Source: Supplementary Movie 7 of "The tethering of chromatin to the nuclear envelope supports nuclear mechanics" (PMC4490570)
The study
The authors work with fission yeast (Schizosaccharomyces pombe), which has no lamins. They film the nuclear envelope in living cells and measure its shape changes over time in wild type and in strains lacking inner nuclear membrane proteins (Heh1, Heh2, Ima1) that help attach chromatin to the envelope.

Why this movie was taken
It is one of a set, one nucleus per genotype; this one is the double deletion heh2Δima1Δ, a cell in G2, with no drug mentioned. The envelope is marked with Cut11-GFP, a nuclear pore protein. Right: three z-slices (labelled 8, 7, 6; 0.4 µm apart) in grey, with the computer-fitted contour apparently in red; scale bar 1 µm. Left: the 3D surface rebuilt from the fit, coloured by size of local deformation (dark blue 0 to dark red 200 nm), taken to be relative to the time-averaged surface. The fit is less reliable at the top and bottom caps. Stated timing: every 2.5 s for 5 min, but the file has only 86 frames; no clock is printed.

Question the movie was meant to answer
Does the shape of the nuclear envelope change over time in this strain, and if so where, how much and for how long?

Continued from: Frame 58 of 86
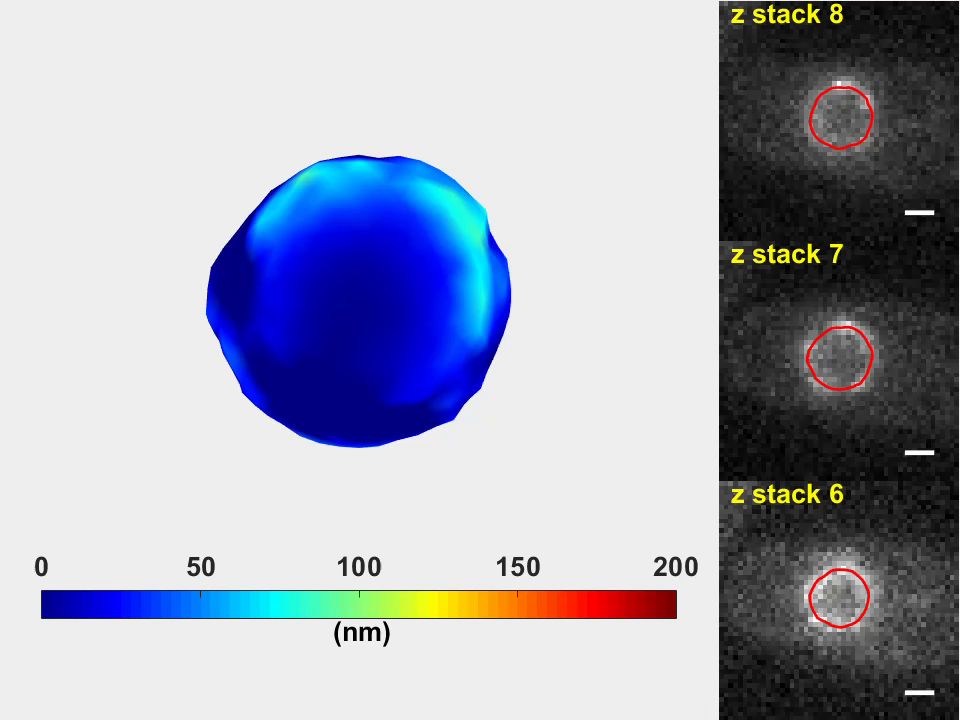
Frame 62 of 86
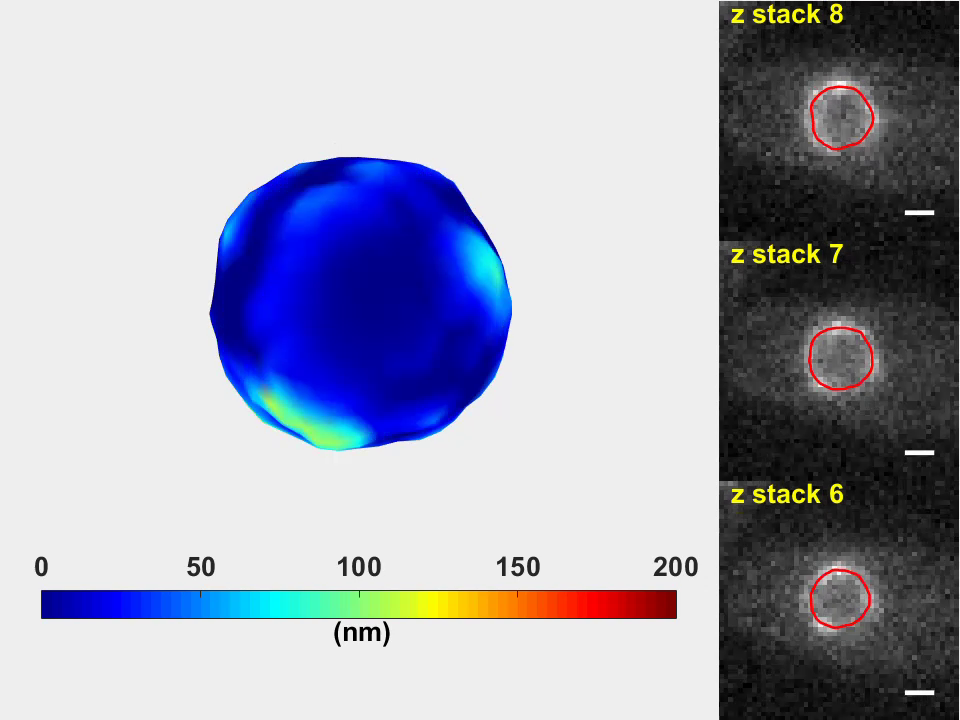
The envelope relaxes, then yields sharply toward the lateral wall opposite the one it had been bulging toward. The earlier arc fades until most of the visible surface lies below about 60 nm. One frame later a narrow protrusion reaches about 150-160 nm on the other side, the largest bulge for some time. It then reads near zero for one frame, while a broad cap of about 100-130 nm rises on the opposite side. By the end that cap has mostly settled, and the protrusion's side is raised again to about 110 nm, its peak spread toward one cell end.

The broad one-frame swap resembles a brief shift of the whole nucleus, as suspected before. The narrow protrusion is less easily explained that way, although a kink in the lowest slice's contour means fitting error could exaggerate it. Its return to an overlapping site hints at a compliant patch or a recurring local load, perhaps chromatin pressing outward. A separate rise of about 75 nm faces one cell end. The quick returns to baseline again favour elastic recovery.

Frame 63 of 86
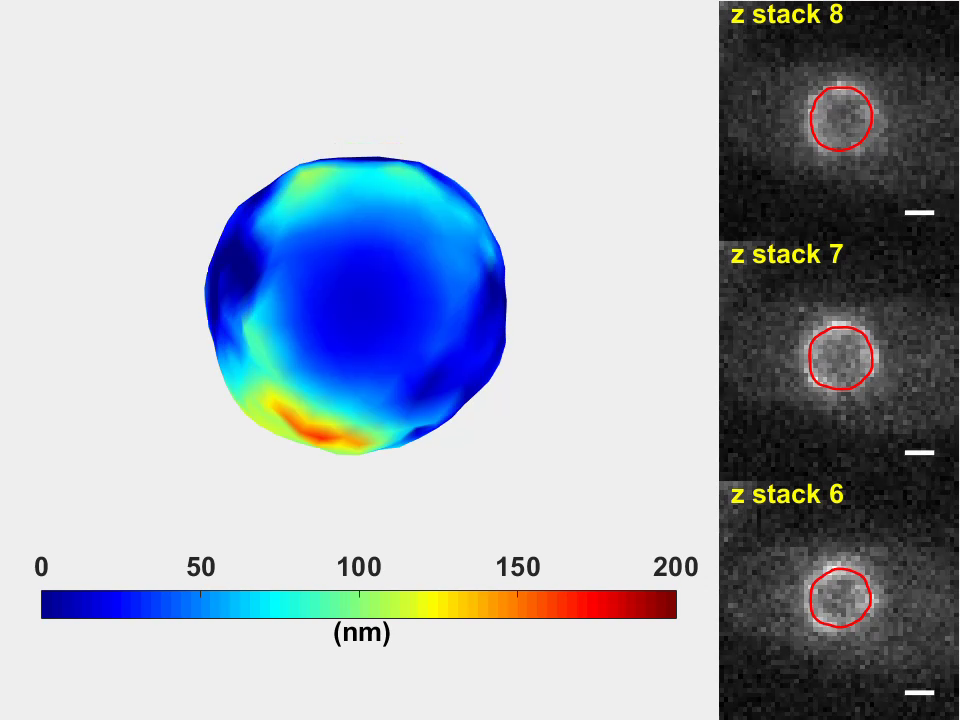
The envelope yields further at the site of the recurring protrusion, while its opposite side also rises, so the nucleus appears briefly stretched on a line oblique to the cell's axis. The bulge grows from about 110 to about 165 nm within one frame and spreads toward one cell end. The side facing the other lateral wall lifts from near baseline to a broad arc of about 75-100 nm, although its outline barely moves. The nucleus lengthens by about 70 nm between the protrusion's shoulder and the far side, but widens only about 30 nm directly from wall to wall. The separate rise of about 75 nm on the far cell-end flank has largely subsided.

A sideways shift alone cannot lengthen the nucleus. The protrusion's growth at a site already raised strengthens the case for a compliant patch or sustained local load, from an oblique microtubule push or from chromatin pressing on a weakly tethered envelope; nothing here separates them. However, weak rises partly ring the visible cap, so a depth shift or fitting error may add to the pattern, and the peak is only about one camera pixel.

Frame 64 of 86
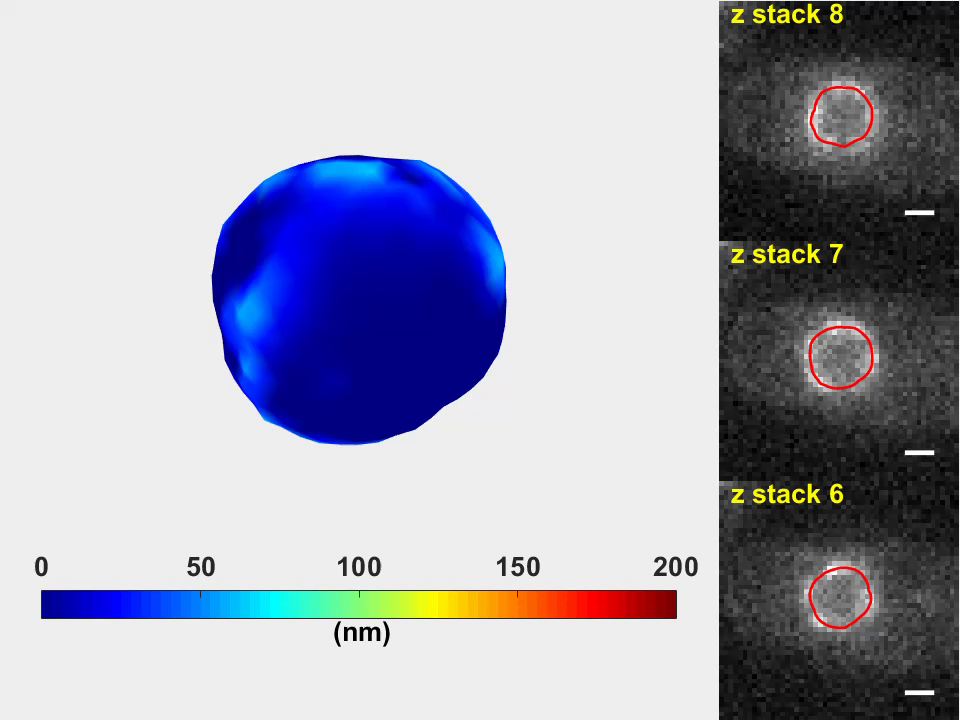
The envelope gives up the recurring protrusion within one frame, and nearly the whole visible surface returns close to its average position. The bulge of about 165 nm facing one lateral wall falls to near zero, and the opposite side's arc drops from about 75-100 nm to a patch of about 60 nm. Only weak rises of about 50-60 nm remain on the flanks facing the cell ends.

The protrusion's side retreats while the opposite edge barely moves, so the nucleus did not simply shift sideways; its width falls by about 60 nm, as expected if a brief stretch relaxed. Membrane tension and the remaining tethers, perhaps through Heh1, could pull the surface back once the load eased, whatever applied it. This weakens the earlier case for a sustained load, which would have ended within about 2.5 s, if the stated timing holds. The encircling ring also vanished with the bulge, so a depth shift or a slightly oversized fit may have exaggerated the previous peak.

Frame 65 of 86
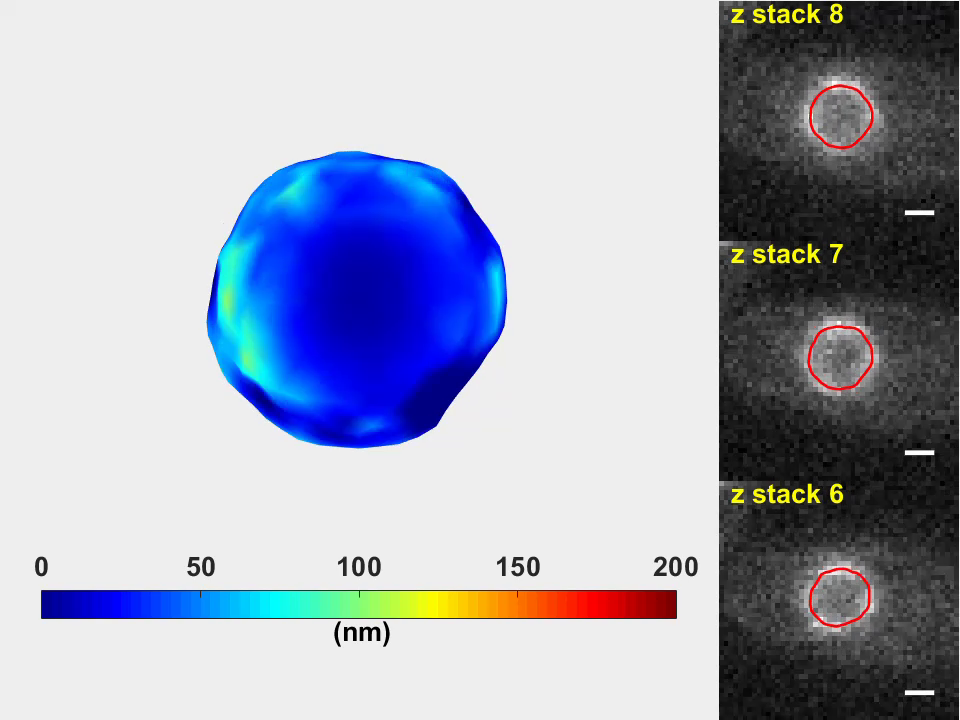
The envelope leaves its near-average shape within one frame and yields mainly on the flank facing one cell end. The weak rise there, about 55 nm, grows into an arc with two peaks of about 100 nm. The opposite cell-end flank also rises slightly, to about 65-70 nm, and the patch facing one lateral wall gives way to two shoulders of about 60-80 nm. The recurring protrusion does not rebuild: its site stays low, and beside it a flat facet, already lying about 60 nm inside its average position a frame earlier, becomes sharper and still reads zero.

Outward bulging beside a flattened stretch fits a soft envelope redistributing a nearly fixed volume. An axial microtubule push fits this place better than the lateral bulges, but chromatin shifting is equally possible. Drift alone would not raise both cell-end flanks. However, weak rises again nearly ring an undeformed cap, so a slightly oversized fit or depth shift may inflate them; this is not evidence of swelling.

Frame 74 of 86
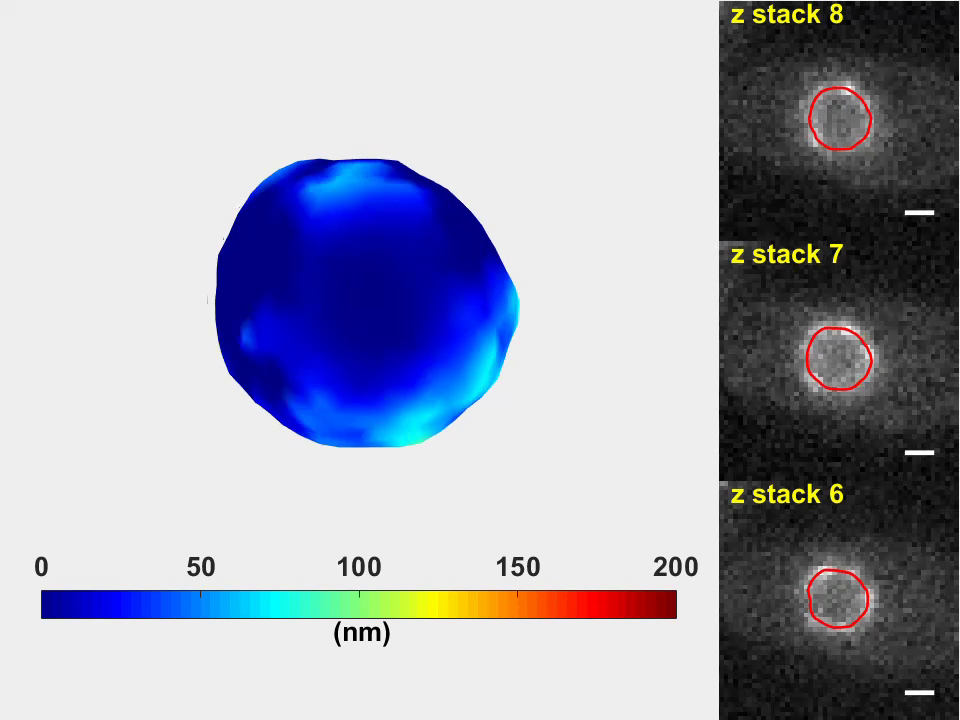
The envelope pushes out at the site of the former flat facet and holds that bulge for about 15-18 s, if frames are 2.5 s apart, before letting go. The shoulder between one lateral wall and a cell end reaches about 125 nm, dips to about 100 nm and climbs to about 150 nm. The nearly opposite side also rises, to about 140 nm, and for one frame becomes the higher peak, at 150-160 nm, while the shoulder's reading falls to about 80 nm. The shoulder then returns as a narrow peak near 165 nm and stays high one frame more. Its outline remains outside its average position throughout, and the nucleus is 70-130 nm longer than usual across this line or from wall to wall, so this is real stretching of a soft nucleus, which drift alone cannot produce.

Within about 5 s of the peak, nearly all the visible surface falls below about 65 nm, so the envelope recovered elastically. A rise of about 75-80 nm then returns at the same shoulder. This persistence and recurrence revives the idea of a compliant patch or sustained load, which I had downgraded; microtubules and chromatin are both possible sources. The surrounding ring of weak rises faded with the bulge, so an oversized fit or depth shift may have inflated its height.

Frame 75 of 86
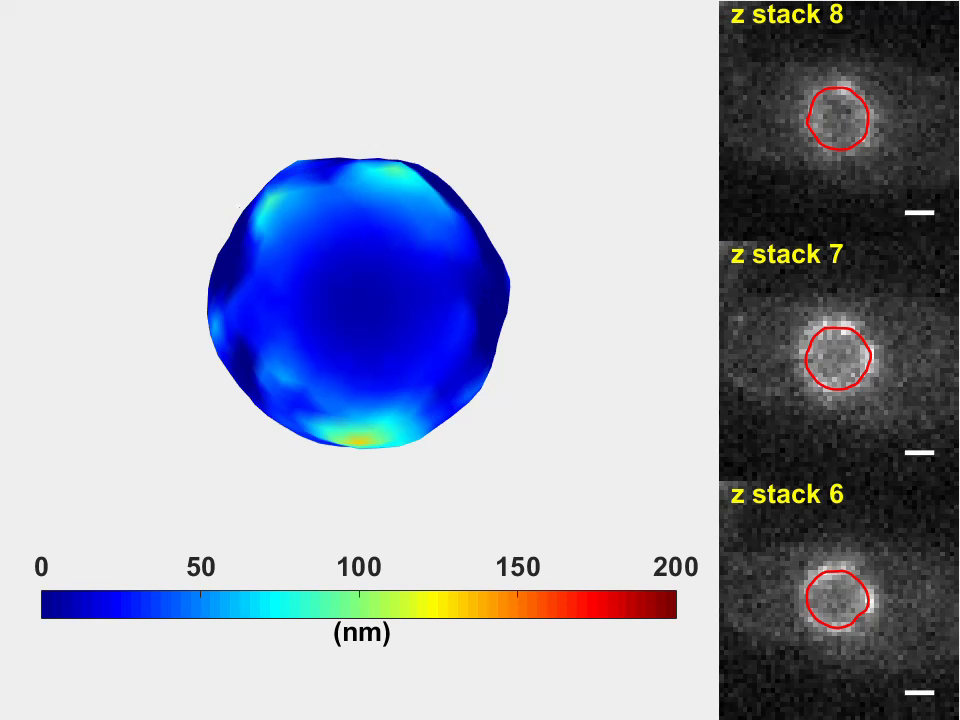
The envelope shifts its yielding from the shoulder to the side facing the adjacent lateral wall, where the bulge reaches about 130 nm. The side facing the other wall also rises on the map, its weak rise of about 60 nm becoming two separate patches of about 85-90 nm. The outline, however, hardly changes between the walls: the far edge stays slightly inside its average position and the nucleus widens by less than 10 nm. So these patches are not good evidence of another wall-to-wall stretch. The shoulder falls to about 60 nm or less, and the cell-end flank beside it drops from about 60-65 nm to near baseline, with a small inward notch there in the lowest slice.

A bulge beside a retreating flank fits a soft envelope redistributing a nearly fixed volume. Both cell-end edges also move slightly in the same direction, so a small axial shift of the nucleus contributes. The shoulder's rapid fall weakens the case for a sustained load there. A faint ring of rises has returned, so an oversized fit may inflate these heights, and the notch could be a fitting error.

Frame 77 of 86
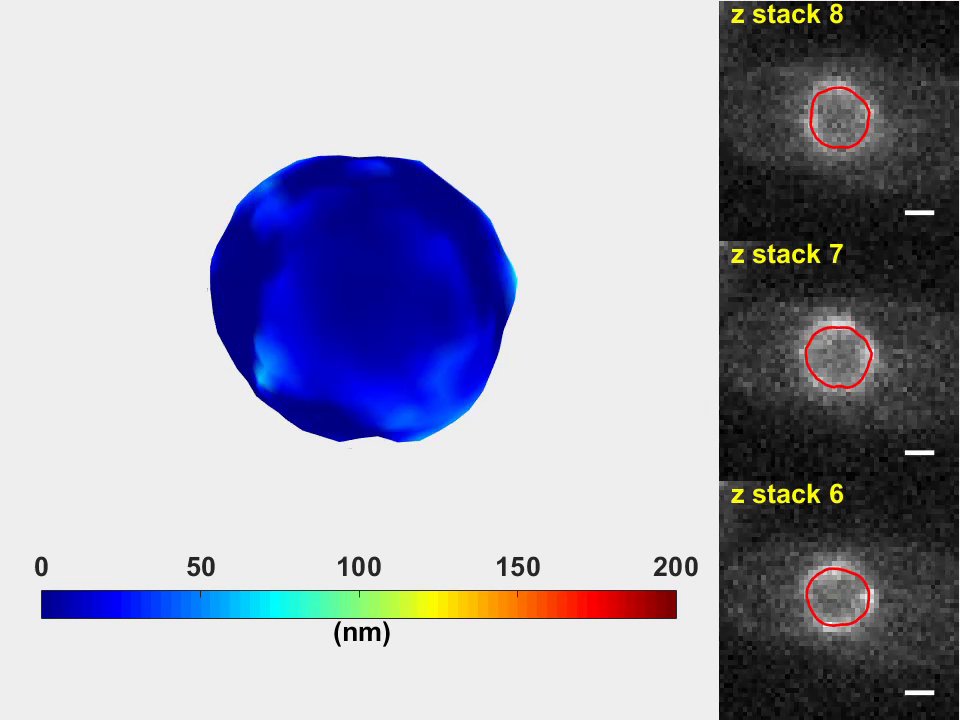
The envelope first swaps its bulge to the side facing the other lateral wall, then relaxes almost everywhere. The roughly 135 nm bulge collapses to about 50 nm in one frame. Opposite it, the two weak patches join into an arc peaking near 155 nm and extending toward one cell end. A frame later the arc has fallen to at most about 50 nm, leaving only small rises of about 60-70 nm, mainly on the cell-end sides.

The one-frame swap could be a small shift of the whole nucleus, but the arc grew where the envelope was already raised, so local yielding, perhaps to shifting chromatin, may contribute. Its loss within about 2.5 s, if the stated timing holds, again favours elastic recovery. The once-recurring shoulder stays low, arguing further against a sustained load there. A slight notch, clearest in the middle slice, now marks the first bulge's site: possibly inward recoil, possibly fitting error. The weak ring fades too, so the fit may have inflated the earlier heights.

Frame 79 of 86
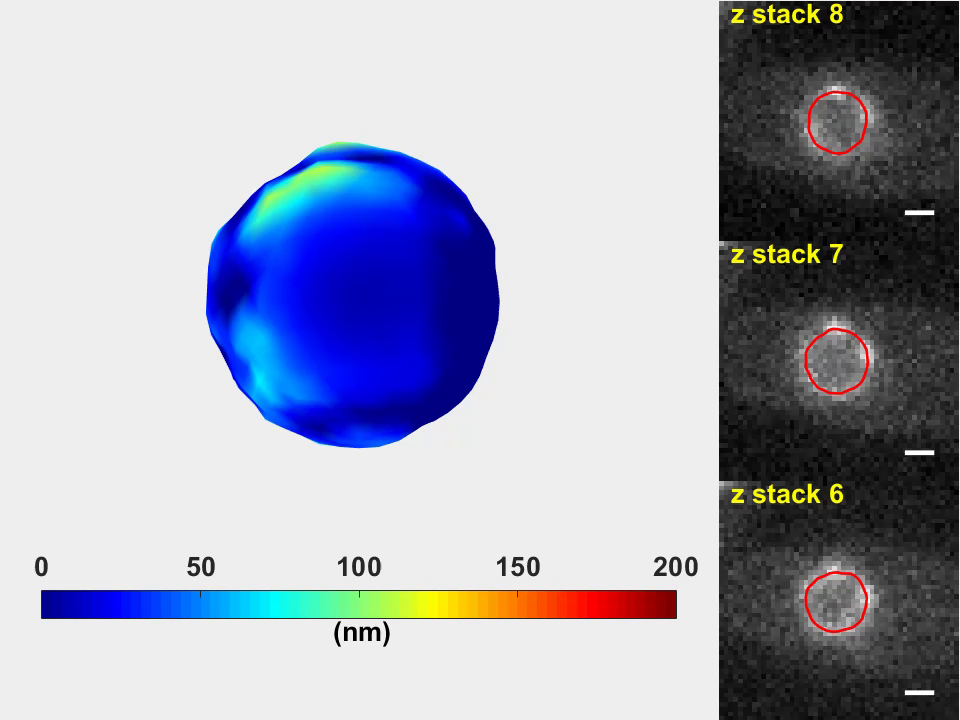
The envelope stretches from one lateral wall to the other while drawing in at one cell-end flank, and only part of this persists. In the first frame, the notched site facing one wall fills in and bulges to about 120 nm, while a shoulder across the nucleus, between the other wall and a cell end, rises to about 110 nm. The flank facing the other cell end retreats to baseline. One frame later the formerly notched site falls to about 50 nm, the shoulder holds at about 115 nm with its peak nearer the wall, and a separate rise of about 70 nm appears along the same cell-end side.

Lengthening across the cell with slight shortening along it is what a soft nucleus of nearly fixed volume would do, perhaps as chromatin shifts; sideways drift would not raise both walls. A small axial shift may still help lower the retreating flank. The notch's immediate loss favours a brief fluctuation or fitting error over a lasting dent.

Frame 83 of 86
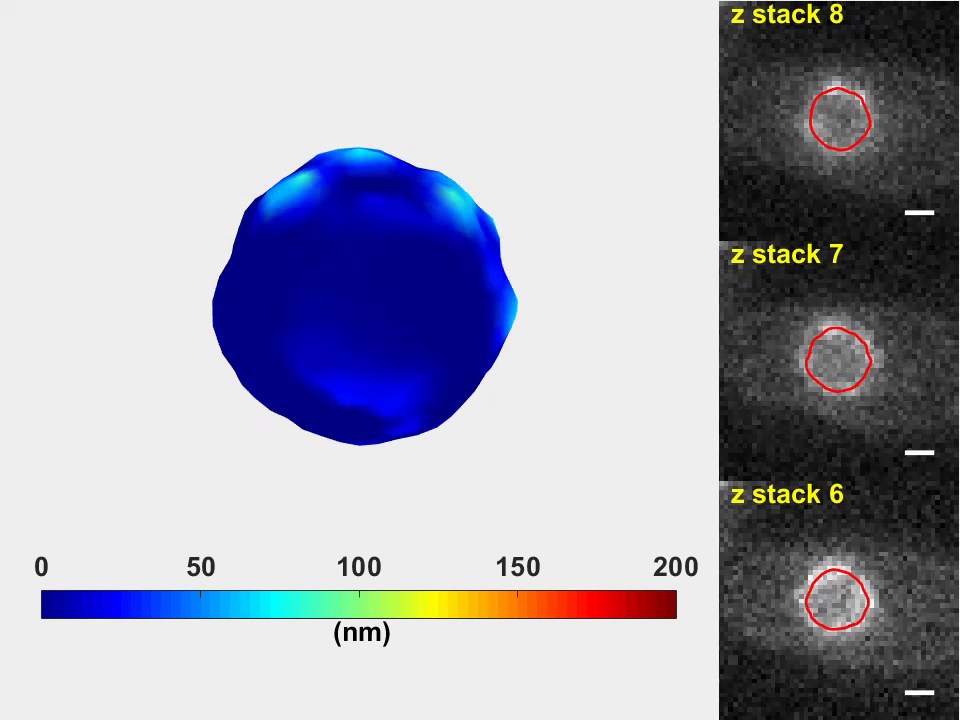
The envelope's bulge moves from the shoulder onto the neighbouring cell-end flank, builds there, then disappears in one frame. The wall-facing part first holds at about 110 nm, then falls to about 60 nm as a narrow protrusion of about 110-120 nm appears on the flank. That grows into a broad arc reaching about 130 nm and spreading back toward the same wall, with a flattened facet on its other side. The opposite cell-end edge barely moves while the flank pushes out, so this rise is local yielding of a soft envelope rather than drift. An axial microtubule push or shifting chromatin could cause it.

The final drop is different: the flank retreats to near zero as the opposite cell-end edge advances by a similar amount, to about 65 nm. A small axial shift of the whole nucleus explains much of this, so it is weak evidence for elastic recoil. Three small separate rises of about 70-90 nm remain toward the wall, giving a scalloped outline that may partly be fitting noise.

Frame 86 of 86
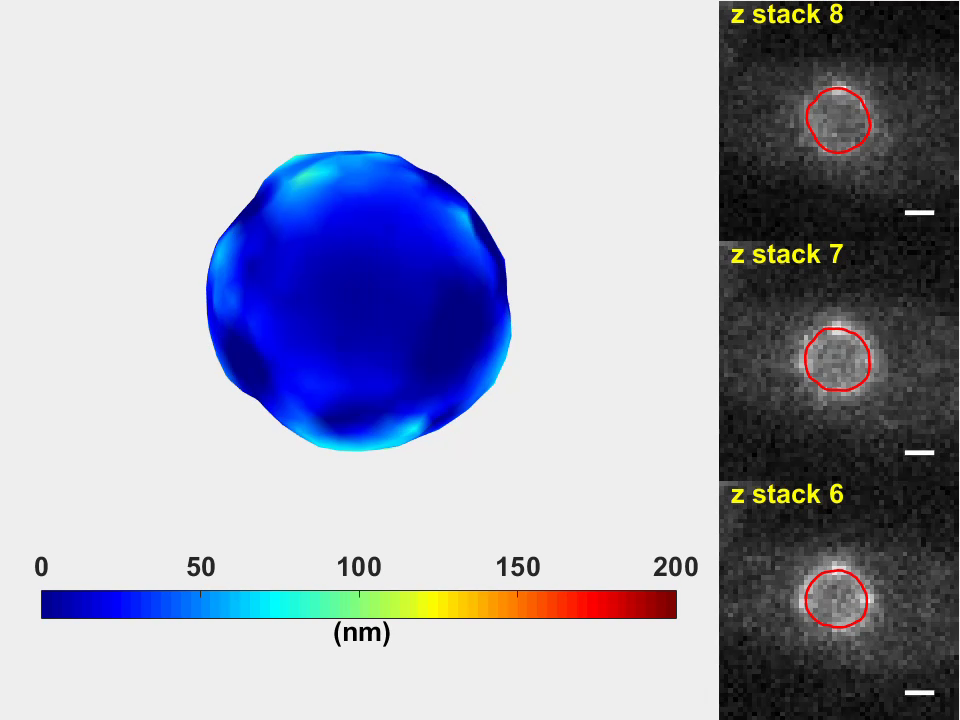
The envelope briefly stretches along the cell's axis, then mostly recovers as the movie ends. The scalloped rises facing one lateral wall first shrink to a patch of about 70 nm, and the cell-end edge that had advanced retreats inside its average position. One frame later that edge bulges to about 125 nm, with a lower arc toward the other wall, while a narrow point of about 100 nm appears at the opposite cell-end side. The nucleus lengthens by about 85 nm along the axis, which drift alone cannot do, but it also widens by about 50 nm, so a fit that came out too large may account for part of this. An axial microtubule push and chromatin movement are both possible, and the sharp point may be fitting error. By the last frame both have dropped to about 60 nm or less, leaving scattered rises up to about 85 nm beside shallow dents.

Across the movie, local bulges come and go in many directions, mostly within seconds, and none lasts. The slowest change is of overall shape: the nucleus began longer than wide, shortened along the cell's axis within about a minute, and stayed nearly round afterwards. Local recovery looks elastic, but whether losing Heh2 and Ima1 enlarges these fluctuations requires many nuclei of each strain.

